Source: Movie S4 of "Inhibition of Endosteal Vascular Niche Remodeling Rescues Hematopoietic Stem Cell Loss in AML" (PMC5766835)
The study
The authors use intravital microscopy of the skull (calvarium) bone marrow of living mice, with other methods, to follow how AML driven by the MLL-AF9 oncogene affects vessels, stroma and healthy blood-forming cells.

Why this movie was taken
To look at the overall marrow stroma. mT/mG recipient mice, with membrane-bound Tomato, were irradiated and given wild-type, non-fluorescent marrow, so red marks the recipient's stromal cells. Blue is Cy5-dextran, injected to label blood vessels. Left: control chimera. Right: chimera highly infiltrated with GFP+YFP+ AML cells; the AML cells are not displayed, for clarity. A title card comes first. White arrowheads in the right panel mark vessels to follow. Each frame is a maximum projection of a 3D stack, every 10 min for 7 h 20 min, with a clock in minutes; played at 10 frames per second. No scale is given.

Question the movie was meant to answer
How do the stroma and blood vessels of the marrow look and behave over several hours in control and AML mice?

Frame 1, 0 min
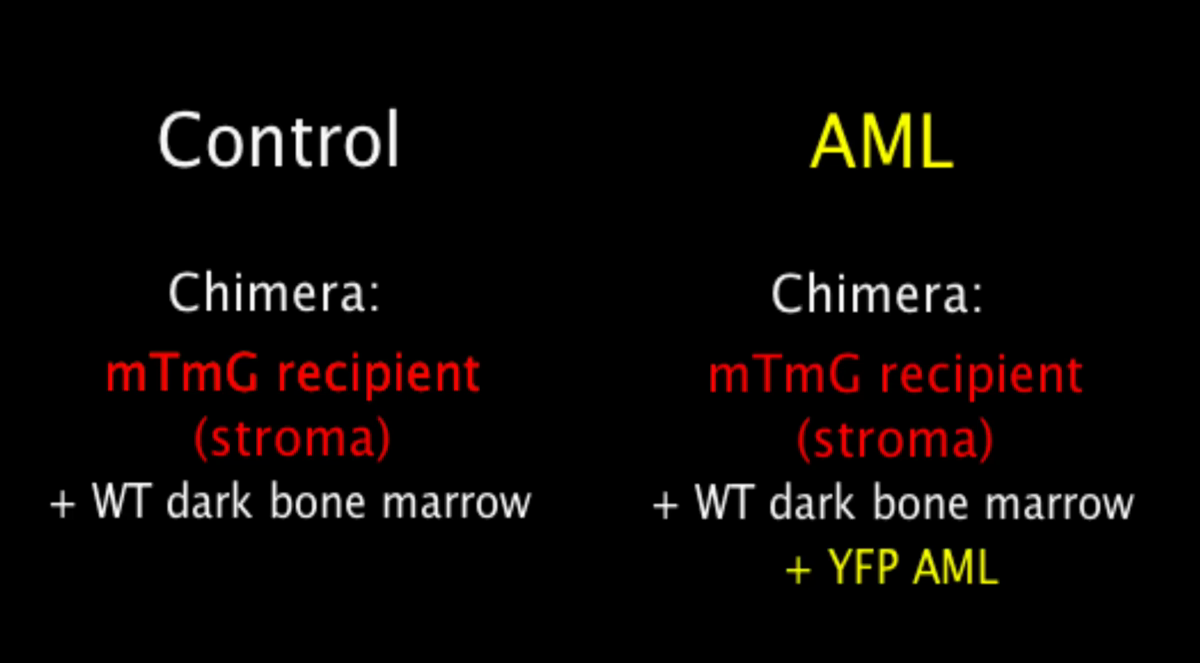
Calvarial bone marrow is a soft, blood-forming tissue packed between bone surfaces and threaded by arterioles and wide, thin-walled sinusoids. Endothelial cells line these vessels, reticular and other perivascular stromal cells wrap them, and osteoblasts line the bone. In healthy marrow this scaffold supplies oxygen and niche signals such as CXCL12 and stem cell factor, and the sinusoidal wall is the gate through which blood cells enter and leave.

The chimera separates scaffold from blood: irradiation clears most host blood-forming cells and unlabelled donor marrow replaces them, so membrane Tomato should mark mainly endothelium, other stroma and bone-lining cells, perhaps with some radioresistant host macrophages. Cy5-dextran fills perfused lumens, so it can report both whether a vessel carries blood and whether its wall leaks. The comparison asks whether this scaffold stays stable over hours, and whether heavy MLL-AF9 leukemia changes it, for instance by crowding, inflammatory signalling or endothelial loss. Because the AML cells are not displayed, dark space in the leukemic marrow cannot be read as empty.

No tissue is visible yet: this card only names the two chimeras, which differ by the added YFP AML, so the state of vessels and stroma remains unknown.

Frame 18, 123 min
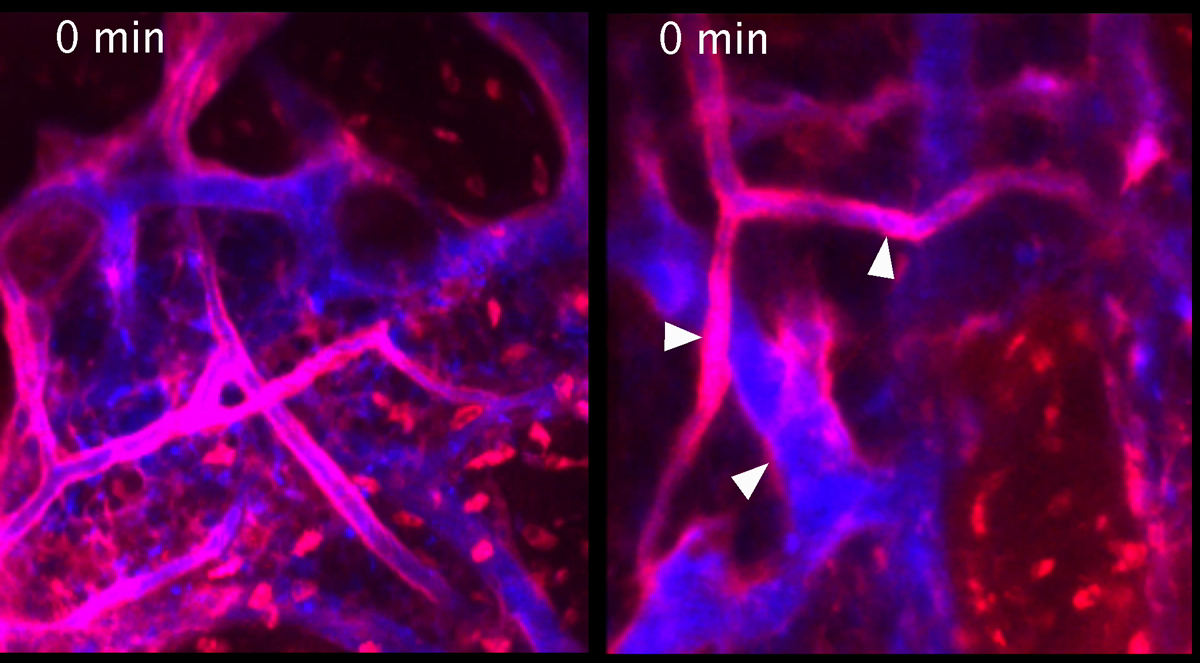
At the start of recording (clock 0 min), both marrows still have perfused vessels, since Cy5-dextran fills lumens in each. In the control, narrow, fairly straight vessels with thick Tomato-rich walls are probably arterioles, whose layered endothelium and mural cells would add up to strong membrane signal. The broader, dextran-dominated channels with thin walls are probably sinusoids. Between them, fine Tomato processes form a mesh consistent with reticular stroma, and scattered dextran specks may be tracer taken up by phagocytes. Small oval Tomato cells spaced through dark areas are plausibly osteocytes embedded in bone.

The leukemic marrow keeps a branching arteriole-like vessel beside a wide, irregular sinusoid, but much less mesh is visible between vessels, where hidden AML cells probably lie. This could reflect stromal loss or displacement, or simply a different site and depth. Diffuse dextran around the vessels hints at leakage but could be out-of-focus signal. The arrowheads pick out arteriole-like segments and the sinusoid edge; one time point cannot show whether they are remodelling.

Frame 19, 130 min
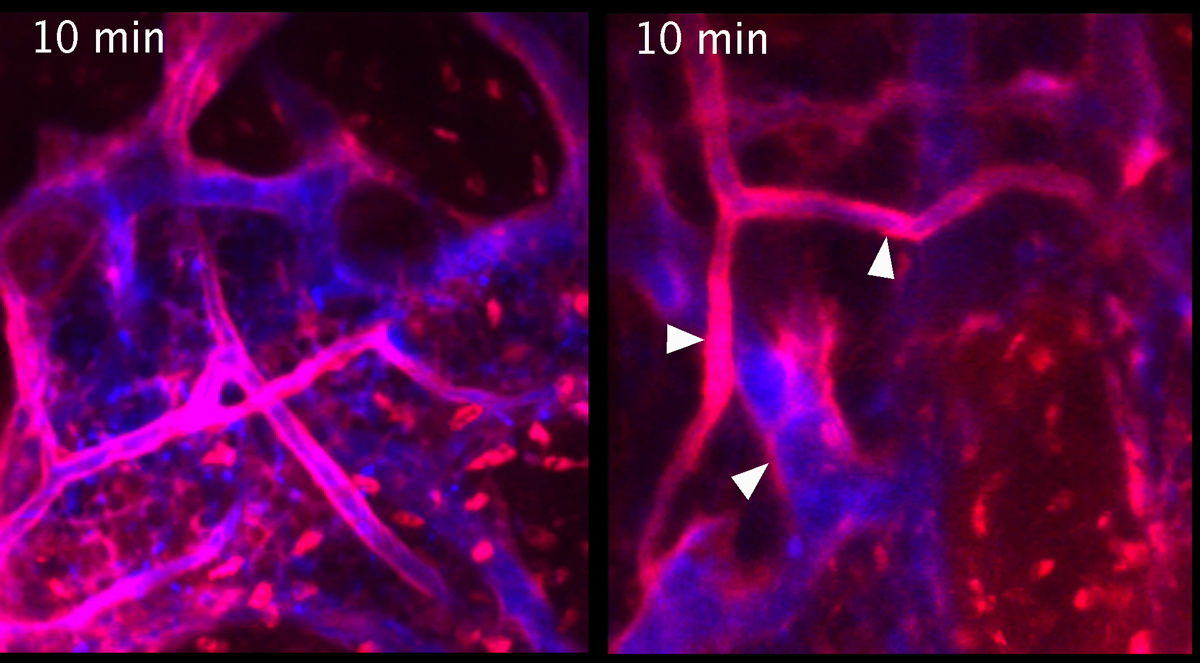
Over these 10 minutes of clock time the blood loses tracer while the vessel scaffold stays put. Dextran dims modestly in the control's broad channels and more clearly in the leukemic marrow, where the marked upright arteriole-like vessel now shows mostly membrane Tomato. Tracer leaving the plasma by renal filtration, tissue escape or phagocyte uptake would do this, although a drop in detection or a focus shift could contribute.

The wide leukemic sinusoid dims unevenly: its upper pocket keeps more dextran than the segment below, perhaps because slow or uneven flow holds tracer there, but one interval cannot establish that. A small round dextran spot beside it persists, as expected if a phagocyte had taken tracer up. The haze around the leukemic vessels fades too rather than building up, which gives no support to rapid ongoing leakage. Branch points, walls and the control's stromal mesh keep their arrangement, so no remodelling is evident yet.

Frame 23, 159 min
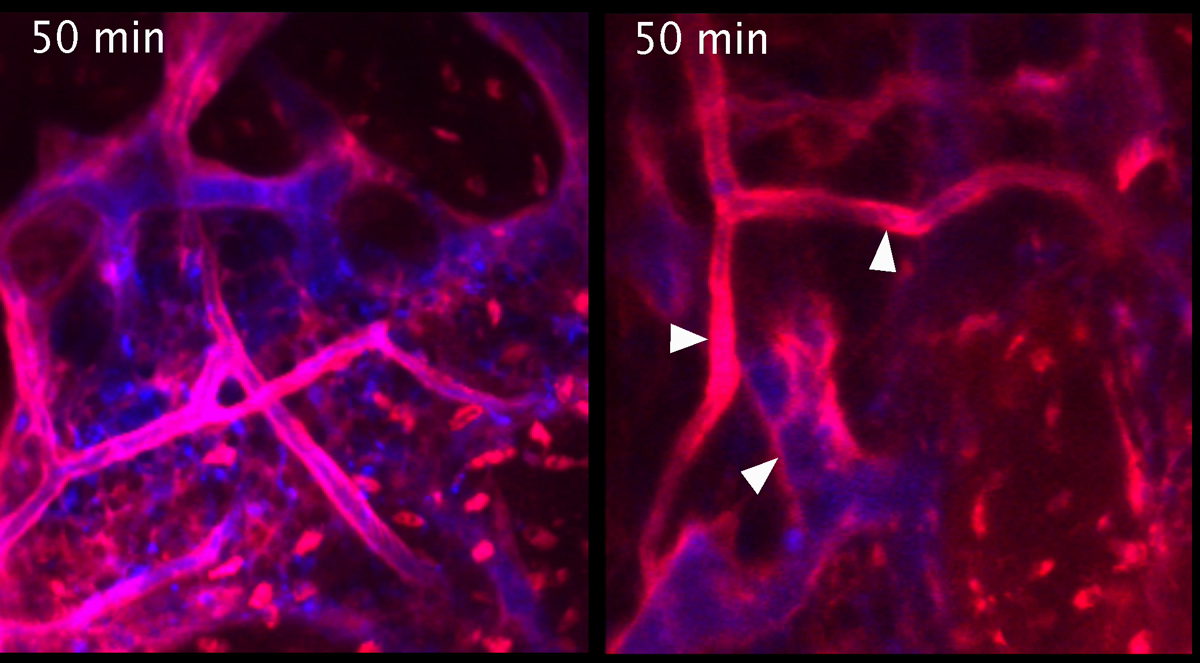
The leukemic sinusoid keeps losing tracer and begins to narrow from one side. Its side pocket holds roughly half again as much dextran as the segment below both at 30 and at 50 min, although both fade. Blood there is therefore probably exchanging slowly rather than permanently stagnant. The thin sinusoid wall facing the upright arteriole-like vessel has moved inward since the start by about half that vessel's width, while the opposite, thicker wall stays in place. Because this wall is seen by membrane Tomato, its movement is not just dextran fading from the lumen's edge. Falling blood filling, pressure from hidden AML cells or endothelial remodelling could cause it.

The arteriole-like vessel itself hardly moves between 10 and 50 min. The control's main vessels keep their course and calibre as their dextran dims more gently, with its broad channels still clearly filled. Its dextran specks stand out as the haze around them fades, which supports uptake into cells rather than free tracer. In neither marrow does extravascular dextran build up, so new leakage is not evident.

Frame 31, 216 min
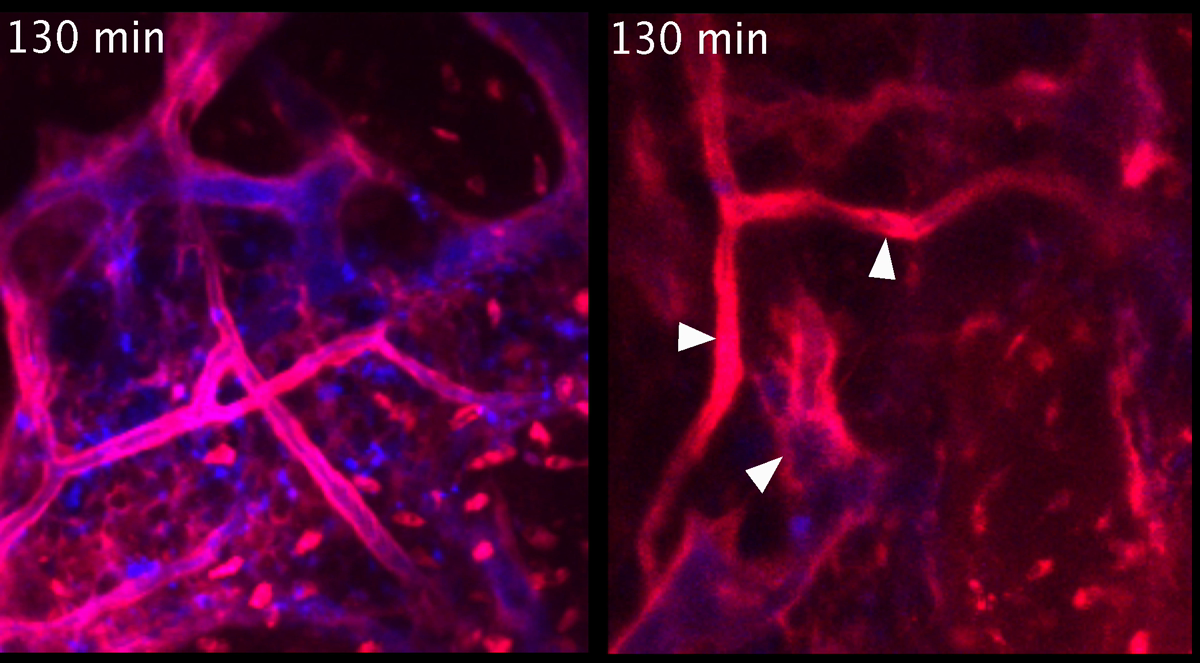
The leukemic sinusoid keeps shrinking rather than breaking open. At the level of its side pocket it is now about a quarter narrower than at the start, because the thin wall facing the upright arteriole-like vessel has kept moving inward while the opposite, thicker wall has not. The pocket still holds up to twice as much dextran as the segment below through about 110 min. By 130 min its outer wall looks thin and ragged, but membrane and some tracer remain, so shrinkage fits better than rupture.

The arteriole-like vessel bows slightly toward the retreating wall, by roughly a third of its own width since the start, although the bone cells nearby stay in place. The tissue between the vessels is probably following into the lost volume, either pushed by hidden AML cells or drawn in as the sinusoid empties. In AML xenografts, marrow vessels also became narrower, and growing tumour cells were proposed to compress them (PMC5598545). Endothelial retraction remains possible too. No dextran plume appears, though little tracer remains to reveal a leak.

The arteriole-like vessels hold their branching. The control's vessels keep their shape and dextran, while some tracer-bearing specks change position, consistent with motile phagocytes.

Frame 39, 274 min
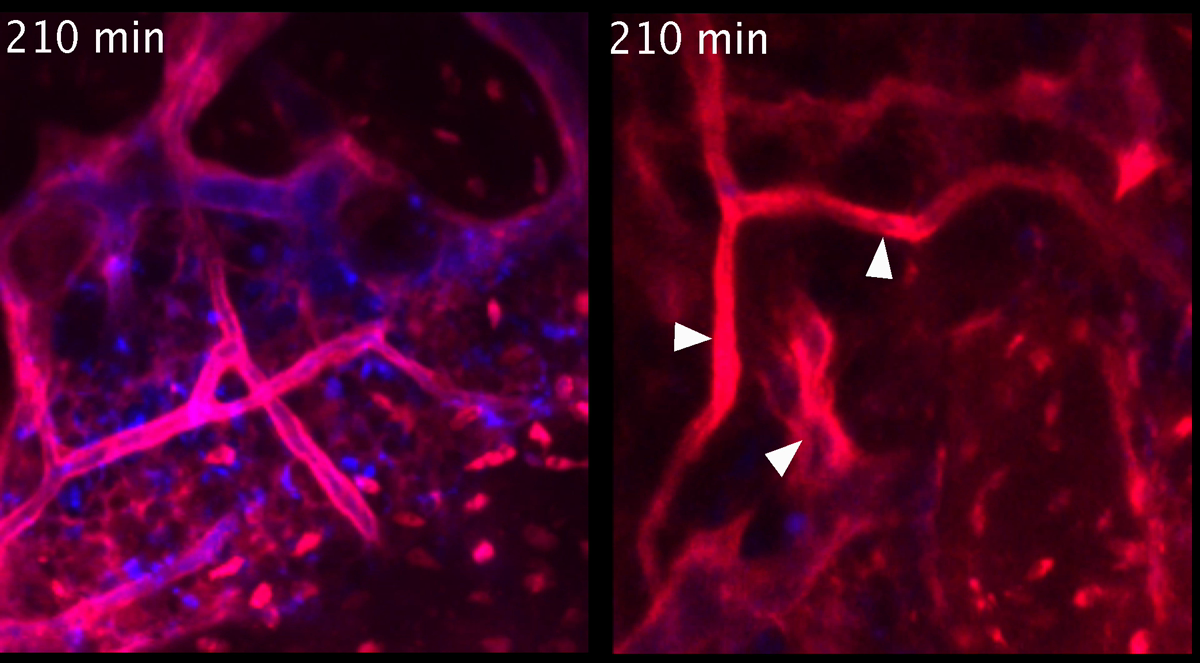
The leukemic sinusoid goes on closing, and its lower segment now narrows too. Beside the arrowhead, the lumen loses about a third of its width between 130 and 210 min. In the stalk above, two separate Tomato-lined walls around a dim lumen at 130 min draw much closer, leaving only a narrow gap by 210 min. The wall on the arteriole side does most of the moving, and dextran in the segment below keeps falling. This slow infolding suggests lost blood filling, outside pressure from hidden AML cells, or both; endothelial remodelling is also possible. The side pocket survives as a small loop with a trace of dextran.

Focus dips around 160–170 min, when a stretch of the arteriole-like branch fades and then returns, but the narrowing outlasts that dip. The arteriole-like vessels keep their branching and approximate calibre, so the shrinkage affects the thin-walled vessel rather than all vessels.

The control's central network holds its shape. One arteriole-like end and a nearby broad channel fade, probably from depth drift, because neighbouring vessels stay intact.

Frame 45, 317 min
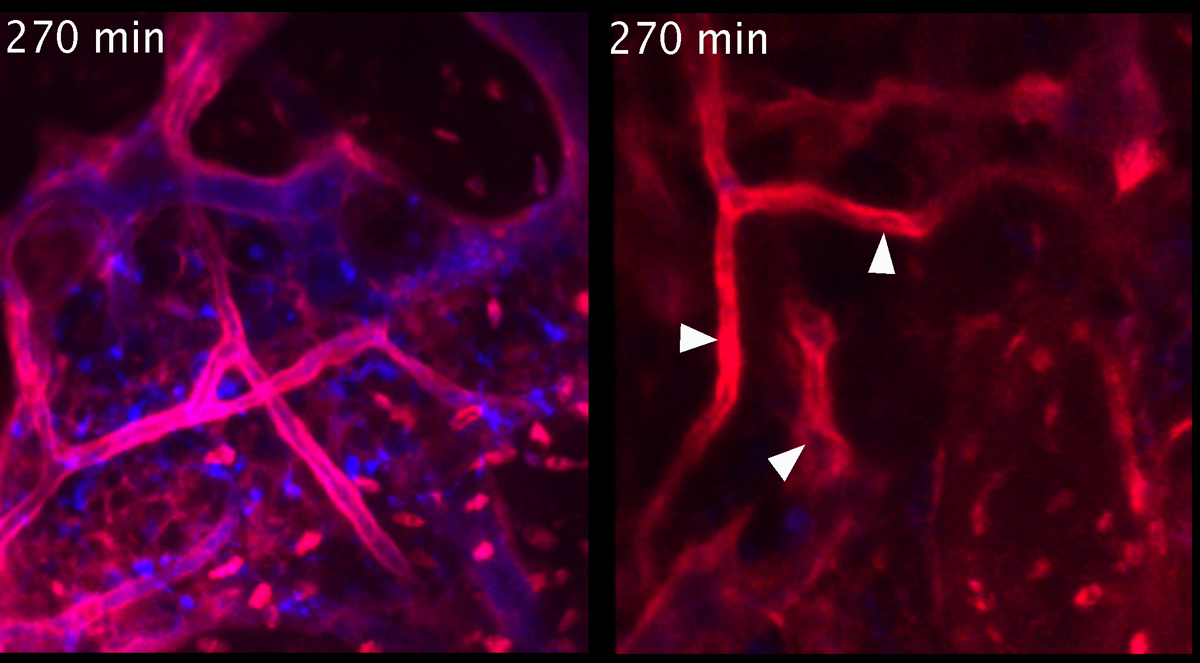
The collapsed leukemic sinusoid does not re-expand; it shrinks into a thin strand with almost no tracer. The faint outer wall facing the upright arteriole-like vessel fades between about 230 and 260 min, and the lower lumen is now about half its starting width. At 270 min two fine Tomato walls still flank a narrow gap along the stalk, so the lumen is severely narrowed but not clearly sealed. Persistence over hours fits lost perfusion with compression by hidden AML cells or endothelial regression, which these markers cannot separate. The arteriole-like vessels have lost nearly all their dextran as well, so an absence of tracer in the sinusoid no longer shows that its blood flow has stopped; the lasting change in wall shape is the better evidence.

The marked arteriole-like vessels keep their course. Their far branch dims late, along with other Tomato structures, so focus drift is likelier than vessel loss, and some of the sinusoid's fading may share that cause.

In the control, the arteriole-like end and neighbouring broad channel that had faded return from about 240 min, supporting depth drift there. Its main vessels and mesh otherwise remain stable, with dextran still in broad channels.

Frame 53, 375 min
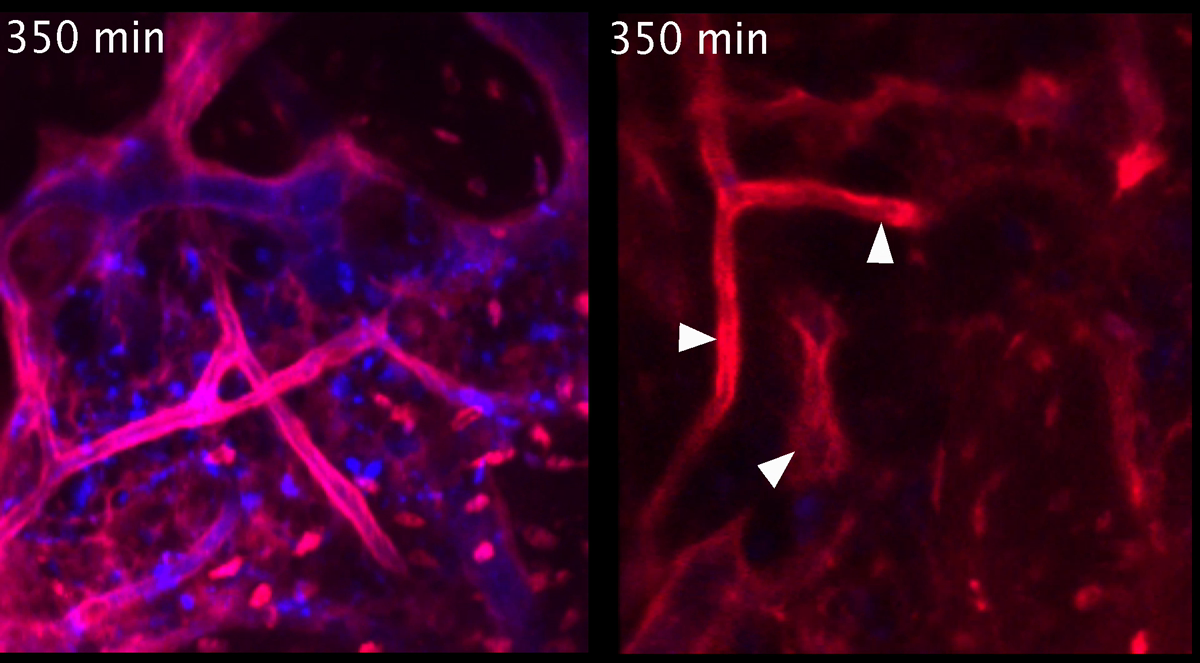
The leukemic sinusoid stays collapsed, and its remnant does not regain width. At 270 min its stalk had two walls under a small closed loop. From about 300 min the loop's cap thins, and by 350 min the walls seem to meet at a waist below a fork that is still faintly capped, while the base is more diffuse. Further folding under pressure from hidden AML cells or endothelial regression could explain this. However, Tomato in the nearby bone cells has dimmed by roughly a quarter to a third over the same time, so a shifting depth may account for much of the blurred waist and frayed outline. Too little dextran remains in any leukemic vessel to test for reperfusion.

The marked arteriole-like vessels persist, with paired walls still visible. The far continuation of the side branch fades to almost nothing, leaving a blunt end; depth drift remains likelier than loss, because other Tomato structures dim and sharpen unevenly.

In the control, arteriole-like vessels and mesh endure and broad channels retain dextran. Dextran-bearing specks rearrange subtly, consistent with phagocytes moving or changing shape within a stable scaffold.

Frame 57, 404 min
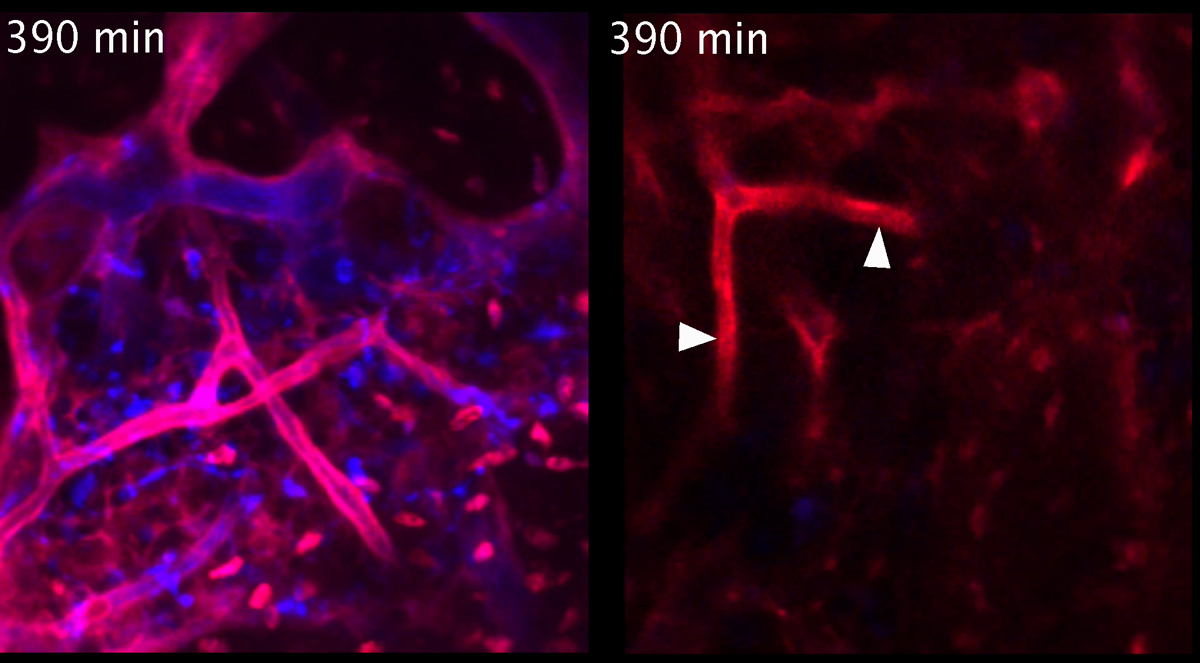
The leukemic sinusoid stays collapsed, but these frames cannot show whether it has closed further. Until 370 min its base is still a broad, pale Tomato sac. By 380 min the stalk looks like a single thin, bright strand and the sac has almost gone. Two membranes folding together would look like this, but so would imaging a shallower or deeper slice of a narrow vessel. The second reading is favoured because the lower arteriole-like vessel and the tissue around the sinusoid's base begin to dim at the same time.

By 390 min Tomato has fallen by about half across the lower tissue, including the arteriole-like vessel and the vessel beneath it, so the further loss of the stalk is not evidence of endothelial regression. A faint cap still closes the fork, so a small pocket of membrane remains above the stalk.

The control's arteriole-like vessels, mesh and dextran-filled channels persist, apart from one deep channel that fades, probably through drift.

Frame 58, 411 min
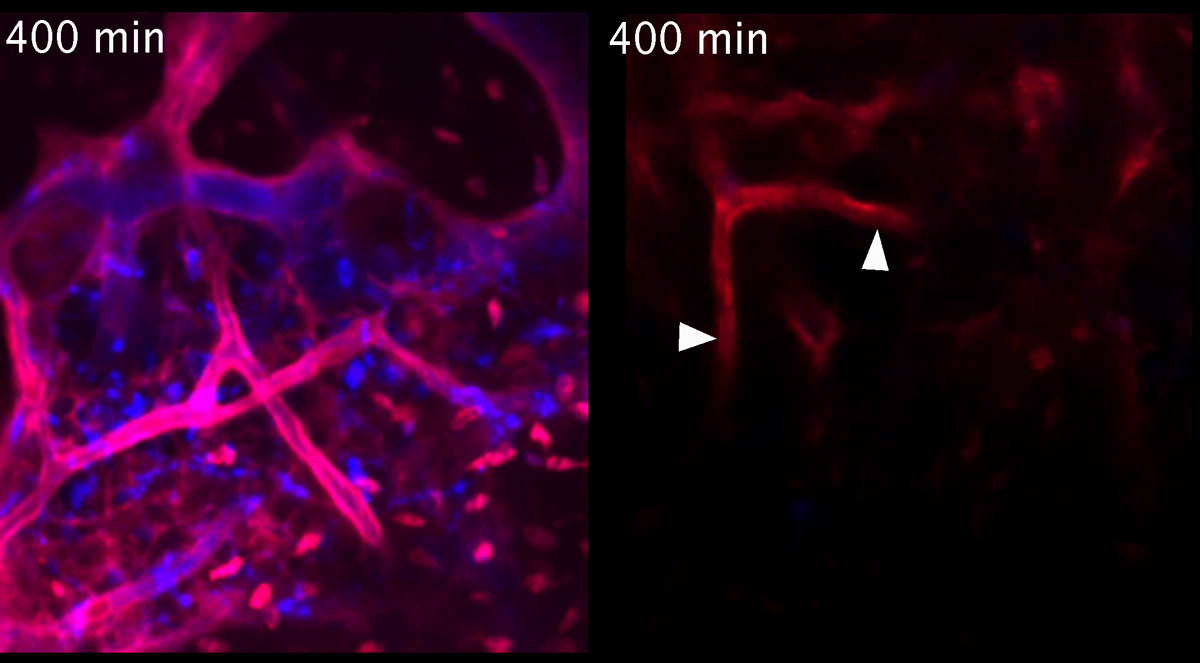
The leukemic marrow shows no convincing new vessel change over these 10 minutes. Tomato dims across almost the whole tissue at once: the arteriole-like vessels, the upper vessel and the sinusoid remnant all fade, with some signal kept beyond the branch point and almost none around the sinusoid's base and the vessel beneath. One elongated Tomato-positive cell or cell fragment past the side branch now appears as a slender, sharper spindle. A shift in imaged depth or loss of collected light is therefore likelier than a sudden loss of membrane from many cells.

The collapsed sinusoid keeps its forked top, while the stalk below fades almost to nothing. Because its neighbours fade too, that gap is not evidence that the endothelium has broken or regressed further.

The control's arteriole-like vessels, mesh and dextran-filled channels stay in place, with only small rearrangements of tracer-bearing specks, consistent with phagocyte movement.

